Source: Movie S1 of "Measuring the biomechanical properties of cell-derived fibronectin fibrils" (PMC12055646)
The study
Human adipose-derived mesenchymal stem cells (ASC52telo) assemble fibronectin (FN) fibrils on the tops of silicone (PDMS) micropillars. The cells are then removed with a detergent buffer, leaving fibrils suspended between neighbouring pillars. The authors use optical tweezers and polystyrene beads coated with anti-FN antibody to pull on single fibrils and study their mechanics. Mechanical tests use fibrils assembled for 24 h.

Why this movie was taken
It documents the bead-handling step with the optical trap that comes before pulling. It is a single-panel greyscale movie, described as fluorescence, looking onto the pillar tops; no living cells are being studied. The supplement does not say which label is imaged; the methods describe fluorescent anti-FN staining and beads that can carry AlexaFluor488. The purple circle is a drawn mark showing the bead's initial position; it is not part of the sample. The trap itself is not marked. Frame interval and scale are not given, and no clock is printed.

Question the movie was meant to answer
How does the bead behave under the optical trap, and where is it relative to the fibrils and pillars over time?

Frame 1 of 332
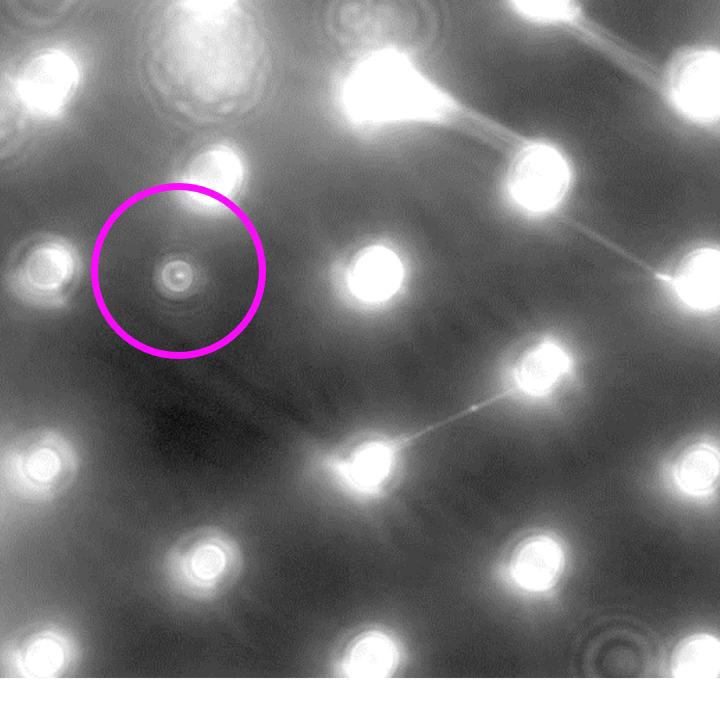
Fibronectin fibrils, left behind after most of their stem cells' material was stripped away, bridge some of the pillar tops here. In work on other cells, integrins (mainly α5β1) bind fibronectin dimers and actomyosin pulls on them, exposing buried sites through which the molecules join into insoluble fibrils [force-exposed sites: PMC5741729]. That durability is why the matrix can outlast detergent extraction and be tested without cell forces. Two rounded, granular bodies remain beside pillars at the edge of the field; they could be cell remnants or debris, so extraction may be incomplete there.

The surviving matrix is uneven. One fine fibril runs straight between two neighbouring pillars, with a small bright spot partway along it that may be a local thickening or attached material. Broader strands, probably bundles of several fibrils, flare from other pillars, while many pillars show no bridge at all. The straight spans suggest that the fibrils are held taut, though shape alone cannot measure tension. The saturated pillar tops probably carry adsorbed fibronectin.

The marked bead lies in an open gap between pillars, touching no sharply focused fibril; the nearest candidate is a very faint, blurred band about 30% of a pillar spacing away. Its concentric rings suggest that it sits somewhat out of the focal plane. One frame cannot show whether the trap already holds it. The experiment's next need is control of this bead, so that it can later be brought to a fibril and used to pull.

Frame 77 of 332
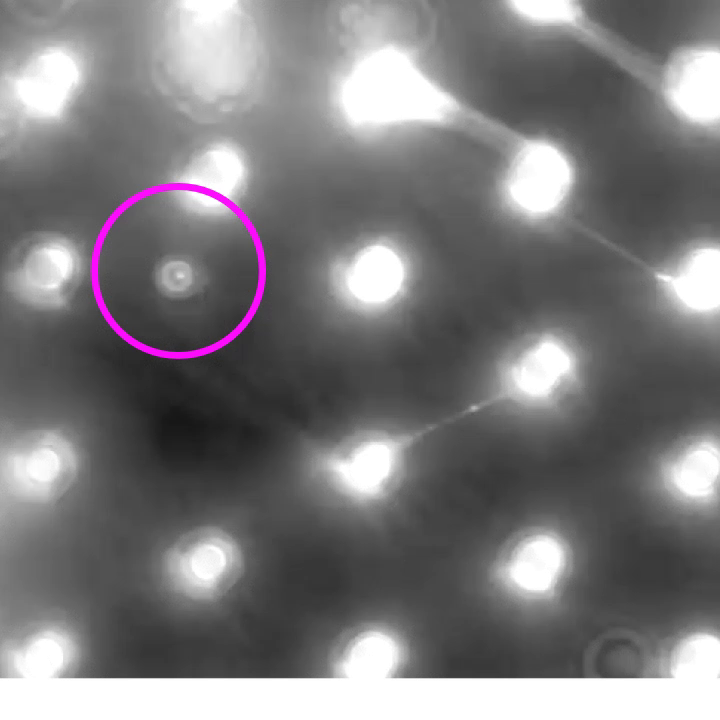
Nothing can be learned yet about whether the bead is held, because one still picture is repeated through frame 76 and a new one appears only at frame 77. The bead lies in the same gap between pillars in both pictures, with no sharply focused fibril reaching it, but that is a comparison of two moments and not a watched hold. A free bead of roughly micrometre size in water should wander by Brownian motion, so finding it at the same place is compatible with the trap, with sticking to a surface below, perhaps through its antibody coat binding adsorbed fibronectin, or simply with little real time having passed.

The suspended fibrils keep their paths and pillar attachments between the two pictures, and the bright spot on the fine fibril stays in place. With no cells left to pull or remodel them, this is what an insoluble, anchored matrix should do. The weaker rings around the bead match a general smoothing of fine detail, so they do not show that it changed height.

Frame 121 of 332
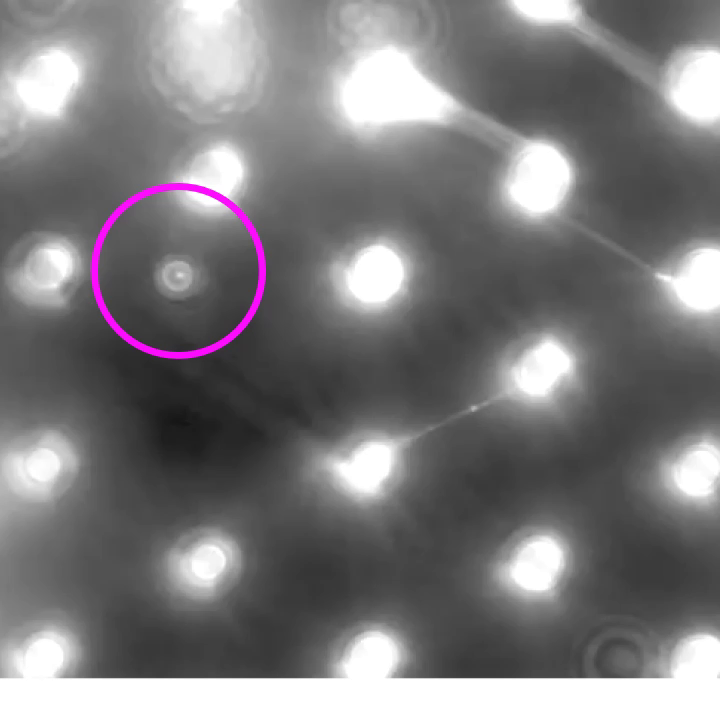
The bead is now watched staying put: it keeps its place in the gap between the pillars to within about 0.3% of the pillar spacing through roughly ten fresh pictures. A free bead of about micrometre size would be expected to wander between pictures, so this is the first real evidence that something restrains it. Its ring pattern also stays about the same size, so it probably keeps a nearly constant height as well as a constant lateral position. A stationary optical trap would do this, but so would adhesion to a surface below, so the cause is still open until the bead moves.

The bead still touches no clearly visible suspended fibril, so its anti-fibronectin coat has no apparent partner among the bridges. The fine fibril with the bright spot stays straight, with the spot in the same place, so there is no sign that the fibril is being pulled or deflected. This is consistent with the handling step before any mechanical test, with the cell-free matrix remaining passive.

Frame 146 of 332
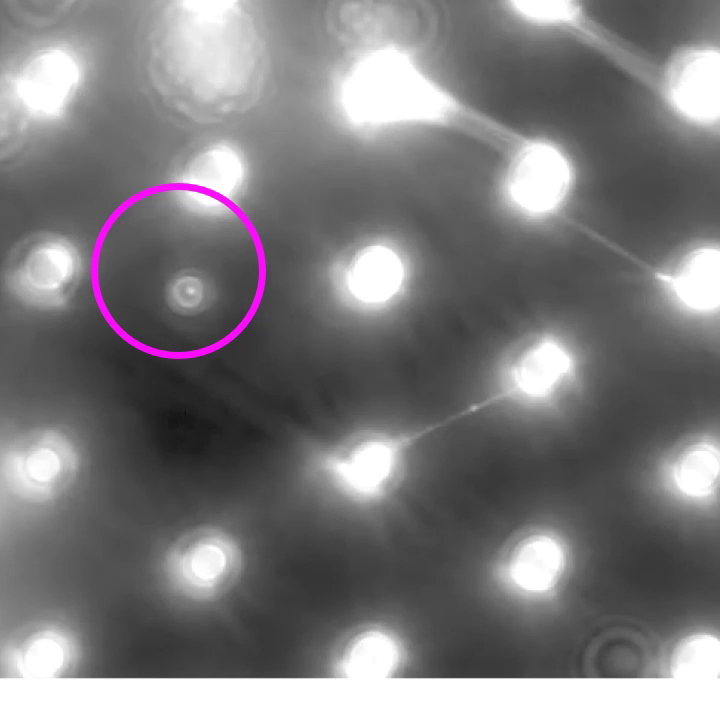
The bead is now moving through the fluid, which rules out firm sticking to the surface below and makes optical trapping the likelier reason for its earlier hold. After staying still for about the first half of this interval, it moves away from the nearest pillar and further into the open gap, covering roughly a tenth of the pillar spacing in three successively shorter steps. The pillars stay fixed, so the bead is moving relative to the sample, not being carried along by a stage shift.

Brownian motion would tend to wander back and forth, whereas this path keeps one general direction. The trap is probably being steered and pulling the bead against fluid drag, although release into a slow flow could look similar over so short a path.

The bead has not reached any clearly visible fibronectin fibril, and the suspended fibrils keep their shape and anchorage. Its antibody coat therefore shows no sign of engaging them, and the motion carries no information yet about fibril stiffness.

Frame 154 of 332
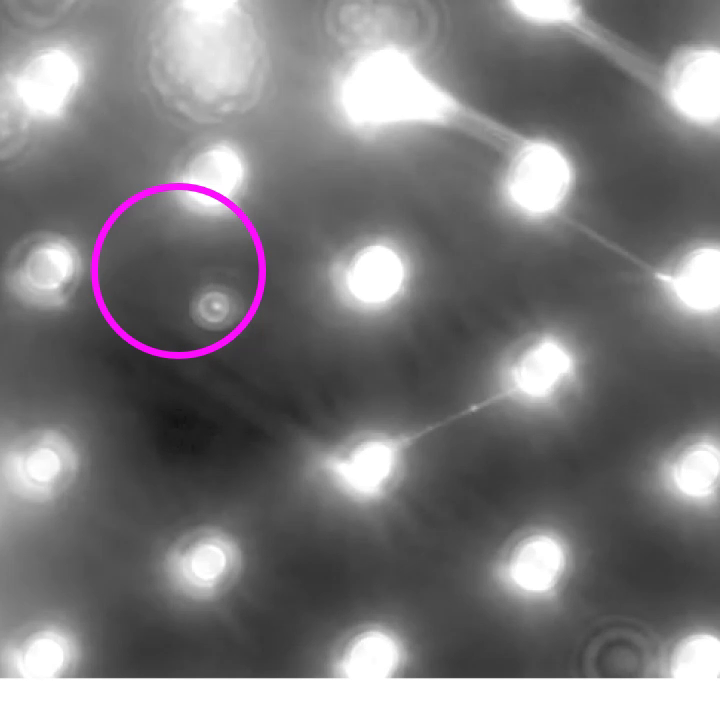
The bead keeps moving through the fluid, covering a further 15% or so of the pillar spacing. It moves faster in the first half, then slows to about half that rate as its path bends a little toward the neighbouring pillar across the gap. A micrometre-scale bead in water has almost no inertia, so its speed follows the force on it at each moment. The slowing and turn therefore fit a trap being steered unevenly. A changing local flow remains possible, but a uniform, steady drift now looks less likely.

The bead's rings stay about the same size, so it probably travels at nearly constant height, as a bead held in the trap would.

The suspended fibronectin fibrils stay straight and anchored, showing no sign that the bead has engaged one. A faint blurred band extending from one pillar toward the gap may be an out-of-focus strand, but the bead has not reached it. The bead is still meeting only fluid drag, not fibril resistance.

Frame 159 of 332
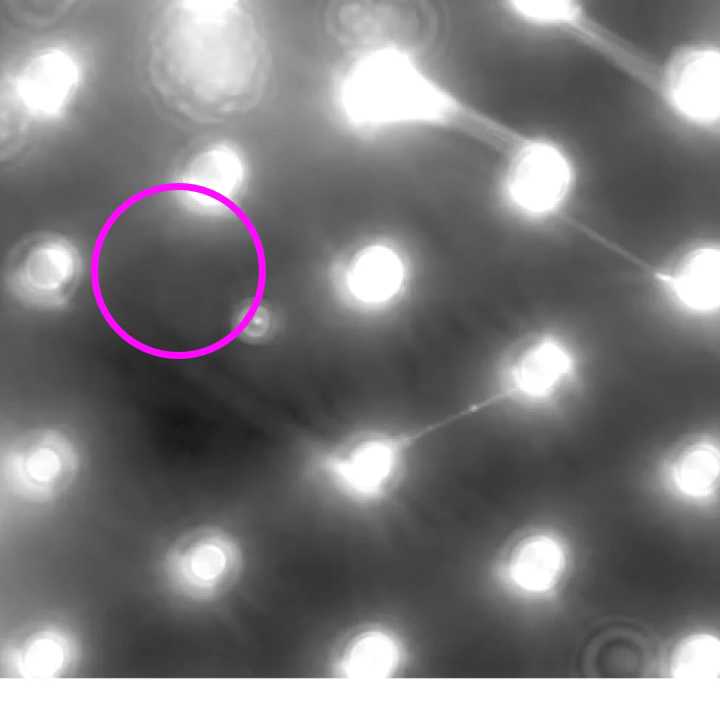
The bead is being carried further through the fluid, and faster: it covers a little over a fifth of the pillar spacing between one fresh picture and the next, more than twice its average advance per picture over the previous interval. It keeps the heading it had just adopted, which points between the neighbouring pillar across the gap and the pillar that anchors the spotted fibronectin fibril, not straight at either. Slowing, turning and then speeding up is hard to get from diffusion or a steady drift, so a steered optical trap is now the stronger explanation, though the trap itself remains unseen.

Drag on a small bead rises in proportion to its speed through the fluid, so a trap would need to pull more than twice as hard, with the bead probably lagging further behind the trap centre. The bead keeps up a similar ring pattern, with no clear sign of a large height change or escape.

The bead remains short of both pillars and clear of any sharply focused fibril. The suspended fibrils keep their shape, so nothing suggests that its antibody coat has engaged one.

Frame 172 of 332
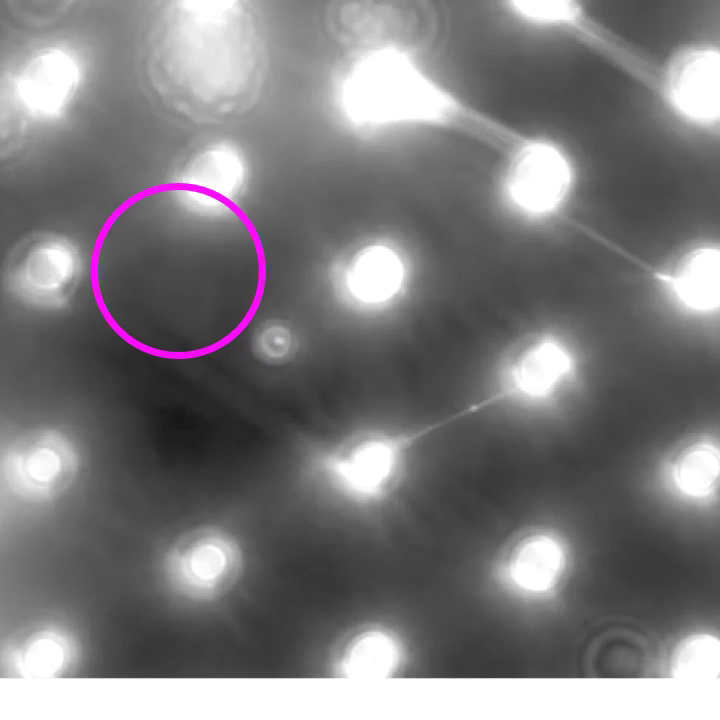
The bead nearly stops and then moves again, as expected if it follows a trap that is steered in steps. It creeps only about 3% of the pillar spacing and then stays there until the end of the interval, when the last fresh picture shows it a further 12% or so along, a step a little over half the size of its previous run. With negligible inertia, it can halt as soon as the pulling force stops, and its lack of obvious drift during the pause argues against a steady flow carrying it. A brief snag on unseen material could also cause a pause, but no strand is visible there.

The renewed motion is diagonal, bringing the bead closer to the pillar that anchors the fine, spotted fibronectin fibril. This could be the start of an approach, although the destination is unknown. The bead remains well short of that fibril and of the faint band beside the pillar, and the fibril stays straight, so the antibody coat shows no sign of binding.

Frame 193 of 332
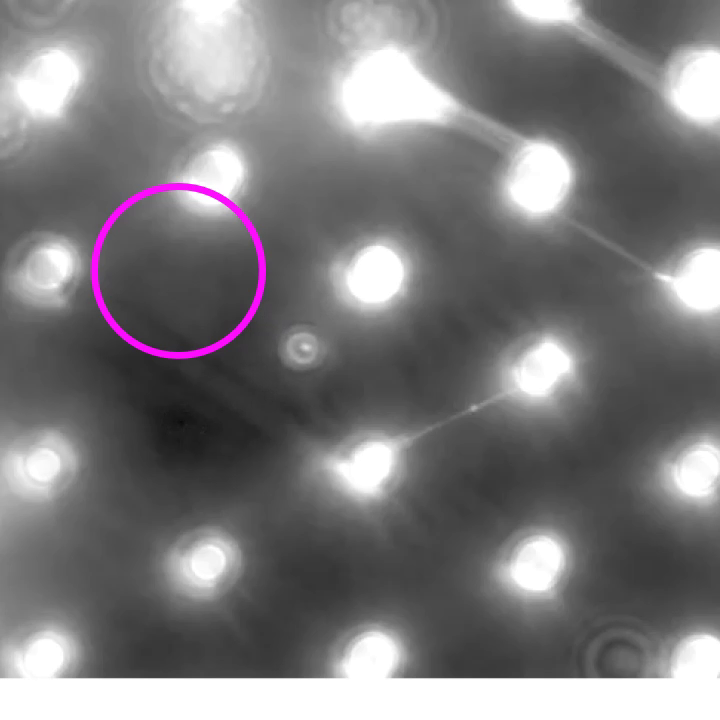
The bead slows almost to a stop and then gathers pace, continuing the uneven motion of a bead held in a trap that is being steered. It advances only about 3% of the pillar spacing in the first half of the interval, then roughly 11% more in the second half, its steps growing gradually from almost nothing to about 4% of a spacing, still much shorter than its last step. A gentler pace needs less trapping force against fluid drag, so the bead is less likely to be lost.

Its path has flattened, aiming between the pillar that anchors the spotted fibronectin fibril and the pillar opposite, rather than straight at either. Such a route would probably keep the antibody coat off fibronectin adsorbed on the pillar tops, where it could stick before reaching a suspended fibril. That purpose is a guess.

The bead's rings change little, so its height is probably steady. The spotted fibril stays straight and the bead is still well short of it, so there is no sign of binding or load.

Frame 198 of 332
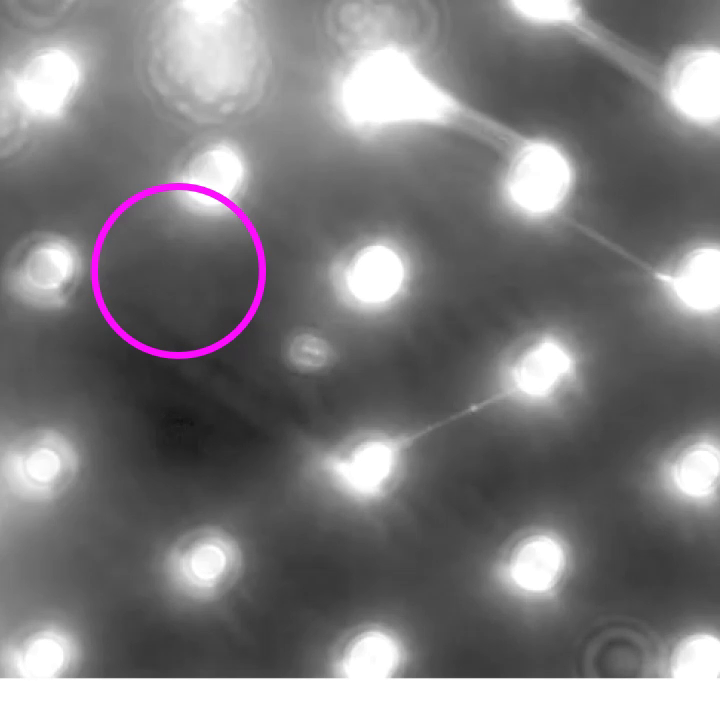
The bead keeps moving through the fluid, advancing about 5% of the pillar spacing toward the opening between the pillar that anchors the spotted fibronectin fibril and the pillar opposite. This continues its earlier heading, as expected if the trap is still carrying it.

The bead's sharp ring and central spot are now smeared into short streaks, roughly along its path. A rigid polystyrene bead should not deform under these forces. Fast travel is a poor explanation, because this step is hardly longer than the one before it, and a step about four times as long earlier in the movie left the ring sharp. Video blending of a moving object is more likely, since the stationary fibril and its spot stay as crisp as before; a small height change or tilt of the bead cannot be excluded, so its height is less certain here.

The bead is still more than half a pillar spacing from the spotted fibril's anchoring pillar. That fibril stays straight with its spot in place, so there is no sign of antibody binding or load.

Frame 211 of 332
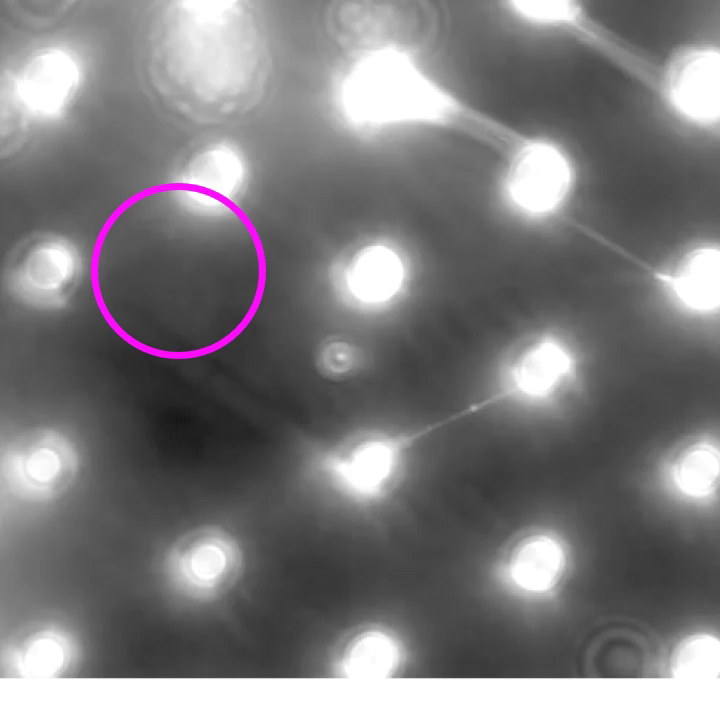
The bead travels steadily through the fluid toward the opening between the pillar that anchors the spotted fibronectin fibril and the pillar opposite, covering about 13% of the pillar spacing without a clear pause. A roughly constant speed means a roughly constant drag, so the trap is probably being steered smoothly and still holds the bead, which is now a little under a fifth of a spacing short of the line between those two pillars.

The bead's compact ring and central spot return partway through, while it still moves at the same pace. This again points to video blending or a brief change in height or tilt as the cause of the smear, and argues against a lasting change in height.

The bead approaches the opening without being deflected toward either pillar, giving no sign that its antibody coat has caught adsorbed fibronectin. It remains about half a pillar spacing from the fibril, which stays straight with its spot in place, so there is no sign of load.

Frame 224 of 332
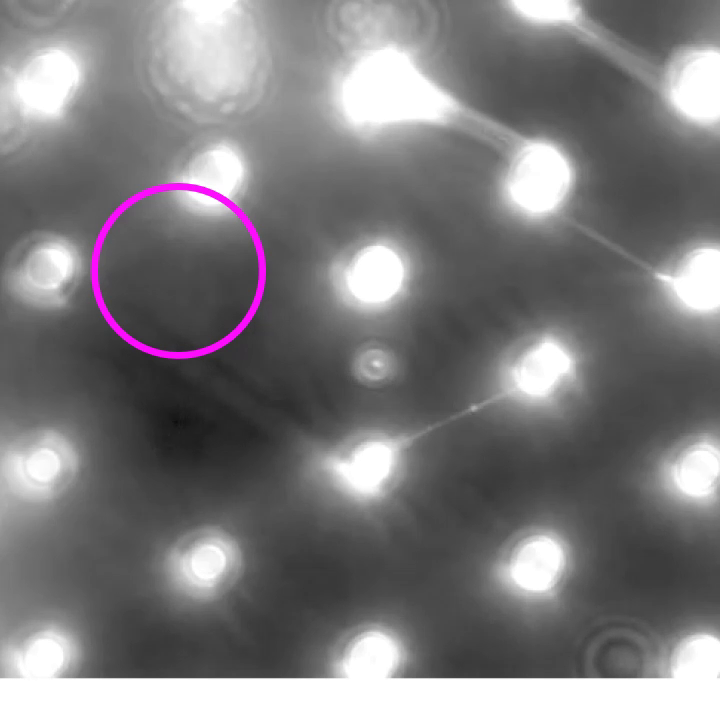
The bead is carried squarely into the opening between the pillar that anchors the spotted fibronectin fibril and the pillar opposite, and now lies on the line joining them, almost midway. It covers about 18% of the pillar spacing, slowing for a while in the middle without stopping. With drag as the main resistance, this fits a trap steered at a slightly uneven pace.

The near-central route keeps the antibody coat far from fibronectin adsorbed on either pillar top. That supports the earlier guess of deliberate avoidance, though it does not prove it. The steady ring size suggests the bead remains trapped at nearly constant height.

The bead is now a little over 40% of a pillar spacing from the spotted fibril, its closest approach in these frames. The fibril stays straight and its spot does not move, so the bead shows no sign of binding or loading it.

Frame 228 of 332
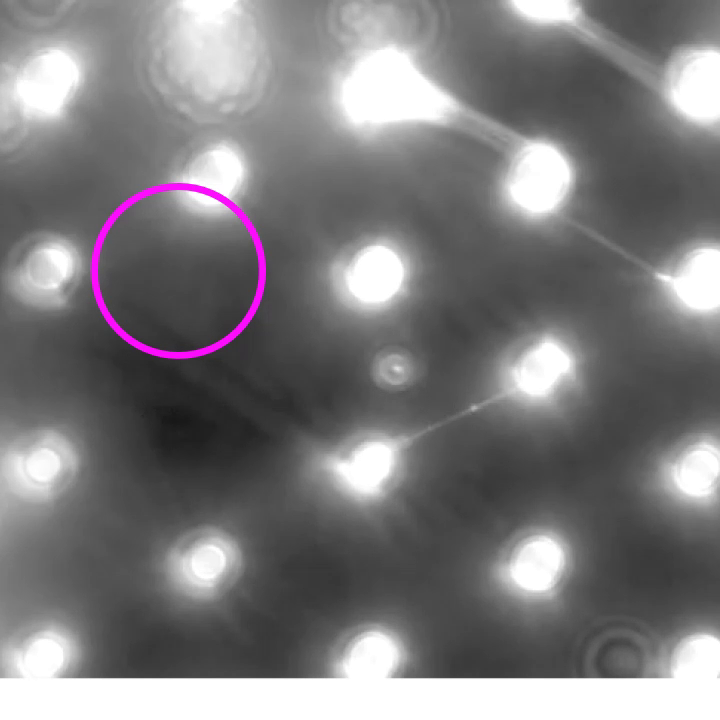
The bead has crossed the line between the two pillars and is moving into the next gap, the one spanned by the spotted fibronectin fibril. It covers about 11% of the pillar spacing between one fresh picture and the next, roughly 1.7 times its average step over the previous interval. Drag rises in the same proportion, so the trap, if it is doing the carrying, must pull that much harder, and it has not visibly lost the bead.

The heading is mostly toward the fibril's far pillar, converging on the fibril at an angle. The bead is now about 34% of a pillar spacing from it and faces its suspended span instead of its anchoring pillar. This strengthens the guess that the fibril is the target, but the bead could still pass by.

The ring keeps its size, suggesting a steady height; the slightly streaked centre may only reflect faster motion or video blending. The fibril stays straight with its spot in place, so no antibody bond or load is apparent.

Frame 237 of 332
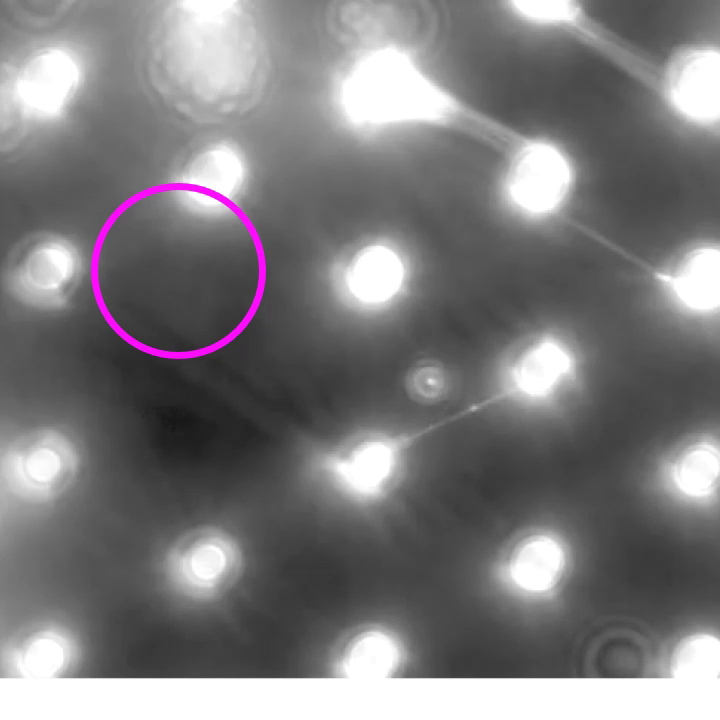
The bead closes in on the suspended fibronectin fibril, moving about 18% of the pillar spacing in a nearly straight line. It slows to about two-thirds of its last step in the first half of the interval, then regains about that earlier speed without a clear stop. Such changes in pace on a steady heading are what a bead dragged by a steered trap should show, though the trap itself is unseen.

The bead's centre is now about 22% of a pillar spacing from the fibril, down from 34%. Its heading, if kept, would meet the span near the bright spot, away from both pillars, which strengthens the fibril as the probable target. Mid-span would be a sensible place to pull, but that intention is a guess.

The bead's ring keeps its size, so its height is probably steady, though not necessarily level with the fibril. The fibril remains straight and its spot stationary, showing no antibody-mediated capture or load yet.

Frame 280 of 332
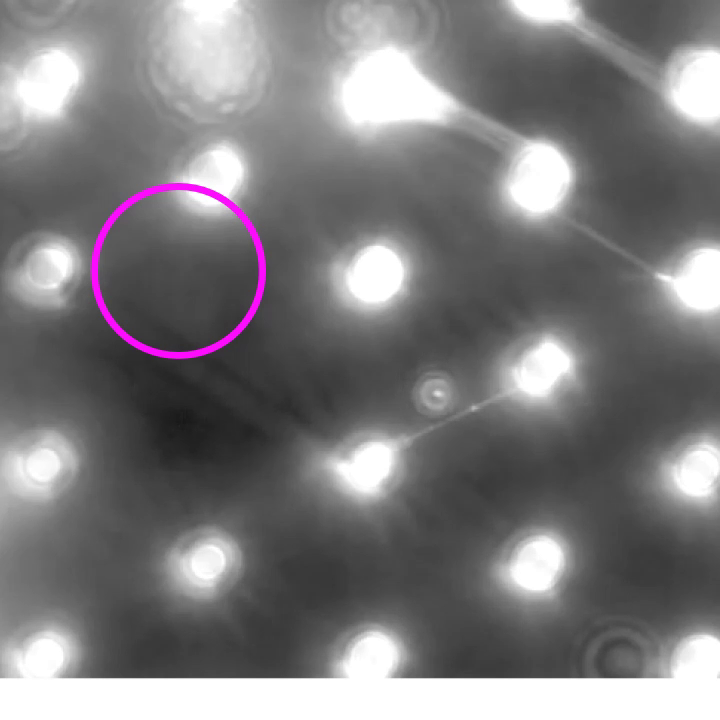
The bead now slows its approach to the fibronectin fibril, holding almost still for about the first third of the interval, then creeping, then taking a clearer step near the end. It covers only about 6% of the pillar spacing in 43 frames, far less than in the previous run. This fits a trap held and then nudged for fine positioning, although a weak, unseen tether could also slow the bead.

The bead's path has turned almost square to the fibril, which would bring it close to mid-span, on the anchoring-pillar side of the bright spot. This refines my earlier forecast of a meeting near the spot itself. Its centre is now about 15% of a pillar spacing from the fibril, with the outer ring close to it, but out-of-focus rings overstate the bead's true edge.

The fibril stays straight and its spot does not shift, so there is still no sign of antibody binding or load. The similar ring size suggests a nearly steady height, though a height offset from the fibril remains possible.

